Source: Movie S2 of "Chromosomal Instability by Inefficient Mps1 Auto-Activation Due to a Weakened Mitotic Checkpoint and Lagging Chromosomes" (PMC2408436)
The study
The authors map phosphorylation sites on the human mitotic kinase Mps1 and test what individual sites do in cell division. They deplete endogenous Mps1 from U2OS cells (a human cell line) with shRNA and replace it with shRNA-resistant, LAP-tagged Mps1, either wild-type or mutant, then follow the cells.

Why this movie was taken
It is one of two example movies of live cells in which endogenous Mps1 was replaced with the T676A mutant, where threonine 676 in the activation loop of the kinase domain is changed to alanine and cannot be phosphorylated. Cells were filmed without spindle poisons. DNA is visualised by co-transfected H2B-EYFP, shown in greyscale (bright = chromatin). Single panel, fluorescence time-lapse. The clock printed in the frames runs from 0 to 75 min over 26 frames, so about 3 min per frame if evenly spaced. No scale bar is visible in the frames supplied. No wild-type control is shown in this file.

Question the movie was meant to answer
How do the chromosomes behave as a cell relying on Mps1-T676A goes through mitosis, and what do the resulting nuclei look like?

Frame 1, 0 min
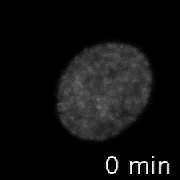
This U2OS cell is about to divide relying on Mps1 that cannot be phosphorylated at threonine 676. In human cells generally, chromosomes condense, the nuclear envelope breaks down, and spindle microtubules capture kinetochores until sister chromatids are attached to opposite poles. Mps1 acts at kinetochores in two ways: it recruits checkpoint proteins such as Mad1 and Mad2, so that unattached kinetochores keep the anaphase-promoting complex inhibited, and it helps correct faulty attachments so chromosomes can align. Activation-loop phosphorylation, which Mps1 can perform on itself, is known to raise kinase activity. The mutant therefore asks whether weakened Mps1 still gives the cell time and accuracy to align its chromosomes; if not, anaphase could start early, with chromosomes lagging or missegregated.

For now the nucleus is still intact, in interphase, probably G2 given that the film is timed to catch mitosis, or at the very threshold of prophase. H2B-EYFP, built into nucleosomes, fills a smooth-edged oval with dim, finely mottled signal, so the chromatin is decondensed and still confined by the envelope. The brighter patches are probably denser heterochromatin and the darker ones probably nucleoli; no separate chromosome threads are resolved. Mps1, the spindle and the kinetochores are unlabelled, so their behaviour must be inferred from the chromosomes.

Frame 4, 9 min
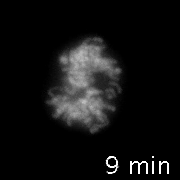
The cell has passed through late prophase into prometaphase, and its nuclear envelope probably broke down between 3 and 6 min. At 3 min the chromatin has coarsened inside a mostly smooth outline, but one side is indented. Before breakdown in other human cells, centrosomal microtubules and envelope-bound dynein dent and tear the envelope, which may explain this. By 6 min the boundary is knobbly and H2B-EYFP much brighter, as expected when condensin and Cdk1 activity pack the same histones into less volume. Such quick condensation suggests that the 0 min nucleus was already entering prophase.

By 9 min individual chromosome arms project outward, and chromatin-poor spaces interrupt the mass. Growing spindle microtubules may occupy these spaces while polar ejection forces push the arms out. No metaphase plate exists yet, so many kinetochores are probably still unattached or wrongly attached. So far this resembles normal mitotic entry; the mutant's test is whether anaphase waits.

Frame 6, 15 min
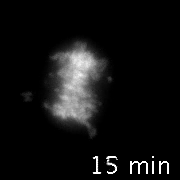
The cell built a rough metaphase plate within minutes but left chromosomes behind, and it may already be starting anaphase. By 12 min most chromosomes had gathered into a narrow, uneven band, so many kinetochores were evidently interacting with spindle microtubules. One chromosome lay well off the plate, probably near a pole, and others protruded from the band. Such chromosomes should keep the checkpoint active if their kinetochores are unattached.

By 15 min the stray chromosome has moved away from the plate instead of joining it, its distance growing by about a third. That fits attachment to the nearer pole only, or transport poleward by dynein. It now looks two-part, either sister chromatids coming apart or one chromosome seen from a new angle. A smaller fragment lies off the plate's opposite face, perhaps the tip of a protruding arm.

The band has thickened by only about a tenth and its arms have blurred together. Sister chromatids may be separating as separase cuts cohesin, only about 9–12 min after probable envelope breakdown; unperturbed human cells usually take 20 min or more. That would fit weak checkpoint signalling and poor error correction by Mps1-T676A. Plate tilt or defocus could also broaden the band, and no clear gap yet confirms separation.

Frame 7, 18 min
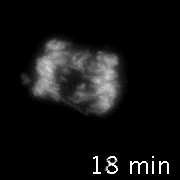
The cell is now clearly in anaphase, which supports the tentative reading at 15 min: two chromosome sets have moved toward opposite poles, leaving a chromatin-poor midzone. Most sister chromatids must therefore have lost their cohesion, so the anaphase-promoting complex has released separase no more than about 15 min after probable envelope breakdown, despite the stranded chromosome. That fits a checkpoint too weak to wait.

Segregation is faulty as well as early. Several chromatin masses lag between the sets, and a thin strand spans them along one edge. The laggards are probably merotelic, with one kinetochore pulled from both poles, an error that Mps1 and Aurora B normally help correct. The strand could be a stretched arm or incompletely resolved sister DNA; some trailing arms may still catch up. The off-plate chromosome remains poleward of one set, so if its sisters have not split, that daughter may inherit both.

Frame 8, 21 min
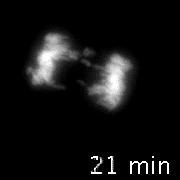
The cell is moving through late anaphase, and its two chromosome sets are pulling apart faster than the mis-segregating chromosomes can follow. Both the midzone gap and the distance between the sets' outer faces have grown, so spindle elongation is probably adding to the shortening of kinetochore fibres. Much of the chromatin between the sets at 18 min has joined one set or the other, so some of it was merely trailing arms.

True errors remain. A rounded mass and a short rod are still in the midzone. The rod lines up with arms reaching from both sets, as expected if opposing pulls stretch a merotelic chromosome or a chromatin bridge. The strand along one edge is no longer continuous; it may have snapped, thinned below detection or left focus. The off-plate chromosome now abuts the poleward face of its nearest set, probably because that set caught up with it.

Both sets are brighter and more compact; other human cells reach peak compaction in late anaphase, although focus may contribute.

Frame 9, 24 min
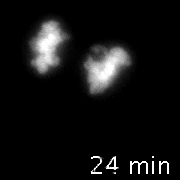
The cell is passing from late anaphase into early telophase, and its lagging chromatin has largely been drawn into, or up against, the daughter sets. The rounded mass, the rod and the strand fragments have all left the midzone, while a dim lobe with a dark centre now sits in a cleft of one set. This lobe is probably late-arriving chromatin, perhaps the rounded mass, bent around a gap; the rest may have merged with the sets or left focus. In other cells, merotelic chromosomes often rejoin late, when one pole's microtubules win, but not always in the correct daughter, so a cleared midzone does not prove equal inheritance.

With no chromatin bridge visible, stretched or trailing arms become likelier than a persistent bridge, although histone-free ultrafine bridges would be invisible. The sets appear no farther apart than at 21 min, but the one with the lobe has also swung by about 25°, so a pause in spindle elongation cannot be told from a change in the spindle's tilt. Their trailing arms have retracted, but both remain lobed. If envelopes now re-form around these uneven surfaces, misshapen nuclei or micronuclei could follow.

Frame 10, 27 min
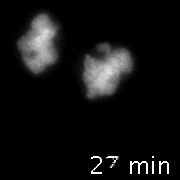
Both daughter chromosome sets are now decondensing, which places the cell in telophase. Each occupies about 30% more area with smoother, softer edges, and its mean H2B-EYFP signal has fallen by about a fifth while the total stays nearly constant. The same labelled chromatin is therefore spreading out, as expected when mitotic phosphorylation is reversed, and bleaching explains little of the dimming. Nuclear envelopes are probably assembling on the chromatin, though they are unlabelled.

The sets are still irregular. In one, the late-arriving lobe has become a hook beside an open notch, joined to the set on one side only; it could be enclosed as a nuclear lobe or bud. The other has filled out on its poleward side around a small chromatin-poor hole, probably a space left between chromosomes or around the former spindle pole; a nucleolus seems less likely this early.

The sets' centres are about 14% farther apart than at 24 min, so separation is still going on. Late spindle elongation or the daughters moving apart could explain this; cytokinesis itself is not visible.

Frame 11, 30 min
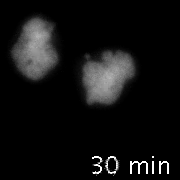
Both daughters are moving further through telophase, with chromatin still decondensing and the nuclei taking on rounder outlines. H2B-EYFP is dimmer and more even, and the bright cores have nearly dissolved into their surroundings, while total signal falls by only a few per cent, so loosening chromatin explains most of the change. Envelopes have probably closed over much of the surface by now, and nuclear import would help the nuclei swell and smooth.

The hook of late-arriving chromatin has drawn in and is now a blunt lobe broadly joined to its nucleus, so it looks more likely to be enclosed as a nuclear lobe than as a separate micronucleus. A different candidate has appeared: the pointed corner facing the sister now ends in a small chromatin knob on a faint, narrow neck. This is probably the tip of a trailing arm left outside as the nucleus rounds up, and it could become a bud or micronucleus, or be reabsorbed.

The other daughter is not free of such remnants: a small pointed spur, broadly joined to the nucleus, stands on its flank toward the sister. Its chromatin-poor hole has shrunk as chromatin expands, which fits a leftover gap better than a growing nucleolus. The gap between the daughters has hardly changed, although their centres have moved slightly apart.

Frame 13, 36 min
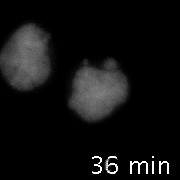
Both daughters are rebuilding interphase-like nuclei. Each has swollen by about a quarter in area, and its H2B-EYFP has become dimmer and more even as chromatin decondenses, probably helped by nuclear import through newly closed envelopes; total signal has dropped only about 6%, so bleaching adds little. The nuclei drew apart until 33 min, but the gap has since narrowed as they expand and their centres have stopped separating, so segregation movement has ended. One daughter is now a fairly smooth oval, still with its small spur, and its chromatin-poor hole has blurred into a faint patch. A sliver of this nucleus has begun to leave the field.

The other nucleus stays misshapen. Between 33 and 36 min it turned by roughly 20–25°, carrying the small knob and a corner on its far side the same way. A dim, rounded body now protrudes, although at 33 min the late-arriving lobe seemed to have merged into the nuclear shoulder. Its angle from the knob is the same as the lobe's at 30 min, so it is most likely the same chromatin, hidden and then exposed by the turn. A micronucleus is therefore more likely than it looked at 30 min, but a connection to the nucleus cannot be excluded. The small knob has not been reabsorbed.

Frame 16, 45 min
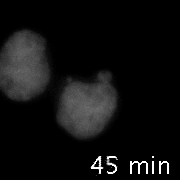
Both daughters are settling into early G1-like nuclei while one keeps chromatin bodies at its surface, the likely legacy of faulty segregation. The nuclei have grown by a further tenth or so in area and H2B-EYFP has dimmed by about a sixth, while total signal in the fully visible nucleus falls only about 7%. The fading is therefore mostly chromatin spreading as the nuclei swell, with a smaller share from bleaching or focus. The smoother daughter's spur has been nearly absorbed into its outline, as expected if it was a trailing arm taken into the nucleus. Its darker patch persists near the same side as the earlier hole, either a remnant of that space or a nucleolus now re-forming.

In the other daughter, the larger body stayed round and protruding throughout, and now sits on a narrowed base. It is a lasting structure rather than a passing view, probably a micronucleus touching the nucleus or a bud on a neck. The smaller knob became a discrete dot, then fainter, and moved steadily away from the larger body. It may be detached, though nuclear turning or reshaping could also separate them. If enclosed in their own envelopes, either could hold missegregated DNA; in other cells, such envelopes are often fragile.

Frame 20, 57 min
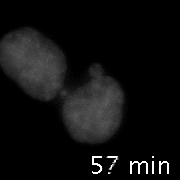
The daughters are progressing through early G1: their nuclei keep growing, come into apparent contact and retain the chromatin bodies left by faulty segregation. Nuclear area rises by nearly a fifth while total H2B-EYFP stays almost constant, so the dimmer, more finely mottled signal reflects interphase chromatin spreading out rather than bleaching. The nuclear centres come closest at 48–51 min. The smoother nucleus then turns by about 40° in all, swinging its long axis toward its sister, so their edges meet by 54–57 min even as the centres begin to part. Cytoskeletal forces probably reposition the nuclei as the daughters spread; with the membrane unlabelled, neighbouring daughters and a binucleate cell after failed cytokinesis look alike.

The larger body remains round on its narrow base, still either a bud or a touching micronucleus. The small dot persists too, now in the cleft between the sisters. From 54 to 57 min both bodies swing about 15–20° the same way around the misshapen nucleus, and its internal chromatin texture turns by a similar amount, so the nucleus is rotating and carrying them. A drifting, fully detached dot is therefore less likely: it may be tethered or pressed against the nucleus. No continuous bridge to the sister is resolved.

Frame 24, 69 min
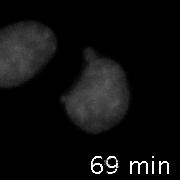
The daughters have reversed their approach: the smoother nucleus retreats while rotating steadily, swinging its long axis by about a right angle, and a wide gap reopens. It is partly outside the field by now, so the later part of this turn is less certain. The misshapen nucleus also turns the same way, by roughly 25° between 57 and 60 min, carrying both chromatin bodies, and then nearly stops. In other interphase cells, dynein and microtubules coupled to the nuclear envelope drive such turning, so the same probably applies here as the daughters spread. The nuclei's independent movement favours two separate daughter cells over one binucleate cell, although cytokinesis remains unseen.

This separation tests for a lasting connection. The small dot stays with the misshapen nucleus and ends up against its edge, and no H2B-EYFP strand stretches toward the sister. The dot is therefore probably tethered to or touching that nucleus, though an ultrafine bridge would be invisible. As the nuclear side between the two bodies flattens and lengthens, they move farther apart until about 63 min and then keep their spacing.

The larger body stays round with a pinched neck through 66 min. At 69 min it looks elongated and its signal runs into the nucleus, but a single such view may be overlap, so a nuclear bud and a touching micronucleus both remain possible. Both defects from mitosis persist into early G1.

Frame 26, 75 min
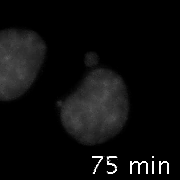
The larger chromatin body has come clear of the misshapen nucleus, so it is now most likely a true micronucleus. By 72 min it is round again and pinched at its base; by 75 min the nucleus has shifted away farther than the body, opening a narrow, darker gap, although a chromatin thread too thin to detect could remain. Its smooth, round outline suggests its own envelope. It holds only about 2–3% of the daughter's H2B-EYFP signal, much the same as at 36–42 min. In a line such as U2OS, which usually carries more than three chromosome sets, that would be of the order of one or two chromosomes, if focus is not misleading.

The small dot still rides at the nuclear edge, probably tethered, while the sister nucleus draws away, about a third of it now outside the field, with no visible bridge.

This cell therefore links an early anaphase with lagging chromatin to a micronucleated daughter; the chromosome that never aligned went to the other daughter. Both fit weak checkpoint signalling and error correction by Mps1-T676A. One cell without a wild-type control cannot prove that cause, since about a quarter of unperturbed U2OS divisions in another study showed some anaphase bridging [PMC10509460], and H2B-EYFP cannot show which chromosomes were misplaced.

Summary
In dividing human cells, Mps1 helps kinetochores hold back the anaphase-promoting complex until chromosomes attach correctly, and helps correct faulty attachments. This U2OS cell relied on Mps1-T676A. Its chromatin condensed from 3 min, and the nuclear envelope probably broke down between 3 and 6 min. Most chromosomes reached a rough plate by 12 min, but at least one stayed off it and moved farther away by 15 min. Anaphase began between 12 and 18 min, probably near 15, and chromatin lagged in the midzone at 18–21 min. The laggards had rejoined or abutted the sets by 24 min. Chromatin decondensed from 27 min and nuclei re-formed, spreading nearly the same H2B-EYFP signal over a growing area. One daughter kept late-arriving chromatin as a lobe, exposed again as a round body when its nucleus turned at 33–36 min and separated by a narrow gap at 75 min, most likely as a micronucleus. A smaller dot stayed at the same nucleus. The sister absorbed a small spur and became a smooth oval with no extra body in view, but part of it left the field, slightly from 36 min and about a third by 75 min.

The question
The cell aligned most of its chromosomes but entered anaphase no more than about 15 min after probable envelope breakdown, without full alignment (12–18 min). It then segregated them with lagging chromatin (18–21 min). One daughter nucleus was misshapen, with a probable micronucleus holding roughly 2–3% of its H2B-EYFP signal and a small chromatin dot (36–75 min); the other looked nearly normal where visible. The authors' other T676A example runs similarly: separated sets by 15 min, lagging chromatin at 18–21 min, lobed nuclei by 30 min. The movie answers the descriptive question clearly for this cell. It answers only partly what T676 phosphorylation does: no wild-type control, no kinetochore, checkpoint or spindle marker, and 3-min sampling. Unperturbed U2OS cells also missegregate; about a quarter showed anaphase bridges in another study [PMC10509460]. Weak checkpoint signalling and poor error correction fit but are inferred. The daughters' total signals agree within about 10%, too coarse to exclude loss or gain of single chromosomes.

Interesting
1. The off-plate chromosome and the micronucleus apparently belong to different daughters. The stray joined the set that became the smooth nucleus, while the body traces to late-arriving chromatin in the other. In cancer cells, misaligned chromosomes that satisfy the checkpoint had the highest probability of forming micronuclei [PMC10082326], so this stray was an exception or its fate was hidden. One possibility is that anaphase brought its neighbours to it before envelopes formed. Moderately sure; chromatin identity blurs at 21–24 and 33 min, and the poleward side of the smooth nucleus leaves the field. Test: track labelled centromeres in 3D in a wider field, then count chromosomes by FISH.

2. The small dot moves with the nuclear edge from 45 to 75 min and turns with the nucleus at 54–60 min, suggesting a chromatin tether, perhaps from a stretched arm or broken bridge. Low confidence; contact alone could explain it. Test: high-resolution imaging with lamin, centromere, PICH and DNA-damage markers.

3. The sister nuclei approach, touch in projection at 54–57 min, then separate while both turn the same way, and the larger body comes clear late. Nuclear movement may expose or pull away a body already enclosed. The movement is certain; its role is a guess. Test: image membrane, microtubules and envelope, and inhibit dynein after mitosis.

